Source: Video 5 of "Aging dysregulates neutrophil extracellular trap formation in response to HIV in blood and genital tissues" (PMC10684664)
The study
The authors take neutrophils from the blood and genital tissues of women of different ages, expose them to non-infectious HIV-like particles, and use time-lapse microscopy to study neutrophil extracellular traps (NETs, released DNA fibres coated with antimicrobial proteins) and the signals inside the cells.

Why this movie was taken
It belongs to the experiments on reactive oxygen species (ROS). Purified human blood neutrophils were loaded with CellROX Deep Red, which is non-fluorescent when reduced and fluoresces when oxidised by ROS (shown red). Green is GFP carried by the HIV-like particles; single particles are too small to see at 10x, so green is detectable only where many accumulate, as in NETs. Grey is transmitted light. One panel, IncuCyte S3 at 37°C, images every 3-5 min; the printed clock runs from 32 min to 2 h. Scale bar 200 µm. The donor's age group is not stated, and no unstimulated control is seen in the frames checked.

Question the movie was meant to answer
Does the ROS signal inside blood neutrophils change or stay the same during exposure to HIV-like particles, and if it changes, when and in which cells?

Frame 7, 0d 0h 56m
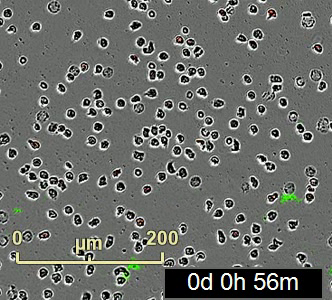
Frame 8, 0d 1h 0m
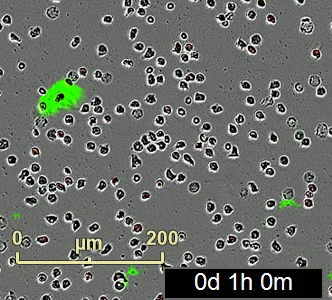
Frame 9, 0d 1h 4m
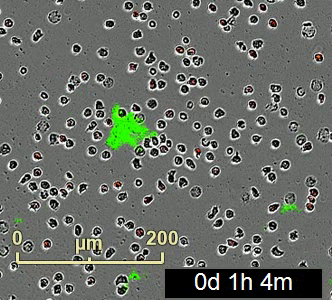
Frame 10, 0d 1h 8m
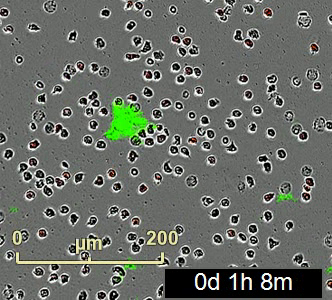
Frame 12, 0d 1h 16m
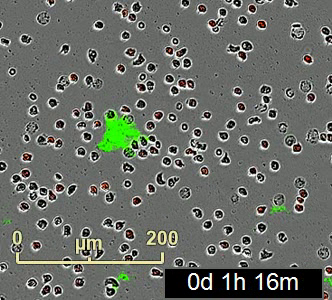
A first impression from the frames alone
A neutrophil appears to swell and pale within minutes of the cloud reaching it, without visible CellROX. Seen: at 1h0 the cell in this position looks dark and compact like its cluster mates. At 1h4 GFP overlies it, and by 1h8-1h16 the cell there is larger, pale, granular and GFP-rimmed. It stays that way to 2h and never shows clear CellROX. The notes treat this swollen cell as a passive anchor, separate from the pale cell already present near the cloud's upper right side. Inference: contact with NET-like material carrying histones, proteases and particles may have lysed or activated it quickly, by a route that needs no visible ROS or that loses the dye. In established work, extracellular histones can permeabilise cells. Alternative: the swollen cell arrived with the cloud, perhaps as its source, and the dark cell was displaced or hidden. One cell only, read from close-ups.

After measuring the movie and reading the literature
Cell swells near arriving cloud, like distant cells
One white blood cell grew larger and paler as a glowing cloud of virus-like particles drifted against it, but two cells far from the cloud and one in another movie changed in the same way, so whether the cloud caused it cannot be told from a single cell.

What is untested comes first. This movie has no DNA or membrane dye and no test in which NETs are added or digested. Cause and death are inferred.

The event is real, in one cell. In channels where the green overlay does not hide it, the seven-cell cluster matches one to one between 1h0 and 1h4, and the lower-left neutrophil itself becomes round, larger and granular. Its halo radius goes from 3.5-4.75 px before 1h0 to about 6 px, lasting to 2h. Mean interior brightness does not jump at contact; it climbs later, so paling is partly a matter of texture.

Does the cloud cause it? The evidence is divided. Against: the cell is already rounder at 1h0, with the cloud about 103 um away, although this is about a one-pixel difference. Two cells in the same movie, about 87 and 206 um from the cloud at their nearest, swell and pale in the same way at similar times. A third does so in Video 3. By eye, only one of about five touching neutrophils swells; the others stay small and dark to 2h. Contact is thus neither required nor enough. For: one in about five touching cells is a higher rate than two in roughly 105 others. Three events give about a 13% chance of this by accident, and the cell was chosen because it was touched. One distant cell also sits beside a faint GFP speck. Automatic contact counting missed the target, so these counts are small and partly by eye.

Weak CellROX is not special. Nine large cells have a median end signal of 5.5, against 27.7 in the rest. The target gains a little late, 12-15 against 27-46 in two dark mates.

The paper does not discuss swelling neighbours. It reports equal cytotox+ cell numbers with and without HIV at 30 min, and Figure 4A appears to show pale, red-poor cells in the control. That these are the same kind of cell is my inference. Rounding during NETosis with chromatin expansion over minutes, histone killing and secondary NETosis are known.

I judge ordinary deterioration or early NET formation, coinciding with arrival, most likely (about 55%), with contact-triggered damage at about 25% and a rounding cell holding the cloud at about 15%. One cell cannot separate them. A membrane-impermeant dye and many touching and non-touching cells, timed against arrival, would.

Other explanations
1. Contact with NET-like material lysed or activated the cell (about 25%). For: size step within the 4-min arrival interval, GFP on the cell, the higher per-cell rate among touching cells, histone toxicity in the literature. Against: 4 of about 5 touching cells stay small and dark, 2 non-touching cells swell, rounding visible at 1h0. Untested: needs a membrane-impermeant dye and added NETs with or without DNase.
2. Reverse direction: an already rounding or dying cell held the cloud or GFP (about 15%). For: shape at 1h0, GFP retained, cloud also beside a cell pale since frame 1. Against: dark cells hold it too.
3. Swollen cell carried in, or dark cell hidden (under 3%): seven cells match one to one.
4. Overlay, focus or drift artefact (under 3%): seen in two channels, neighbours sharp, lasts to 2h.

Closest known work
PMC6138659 (passages read), nearest to the morphology: chromatin expands within minutes and neutrophils round up before rupture. Differs: PMA, LPS or ionophore, with DNA imaging.
PMC10980821 (passages read), nearest to the proposed cause: NETotic cells induce secondary NETosis in nearby neutrophils, near a NET plaque at 180 min. Differs: hours, SYTOX, populations.
PMC7366688 (passages read): histones kill neutrophils within 1 h. Differs: purified histones.
PMC9679651 (not opened): spontaneous versus agonist-induced NETosis.
Left as new: only the possible 4-min interval after a drifting NET arrives, in one cell, and that link is untested.

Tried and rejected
Ring fitting on 116 cells: x136,y40, x177,y37 and x37,y174 rejected by eye as shape change or neighbour confusion; x62,y62 was pale early. The detector recovered B and missed A, so event counts are lower bounds. Automatic contact counting failed as a test: it found 3 cells within 9 px of the cloud, none swelling, but missed the target and most cluster mates, so the 1 of about 5 is a count by eye. A mean-brightness test of paling did not show an abrupt change at contact. My first reading, "not supported", was softened to "cannot tell" because the per-cell rate leans towards contact.

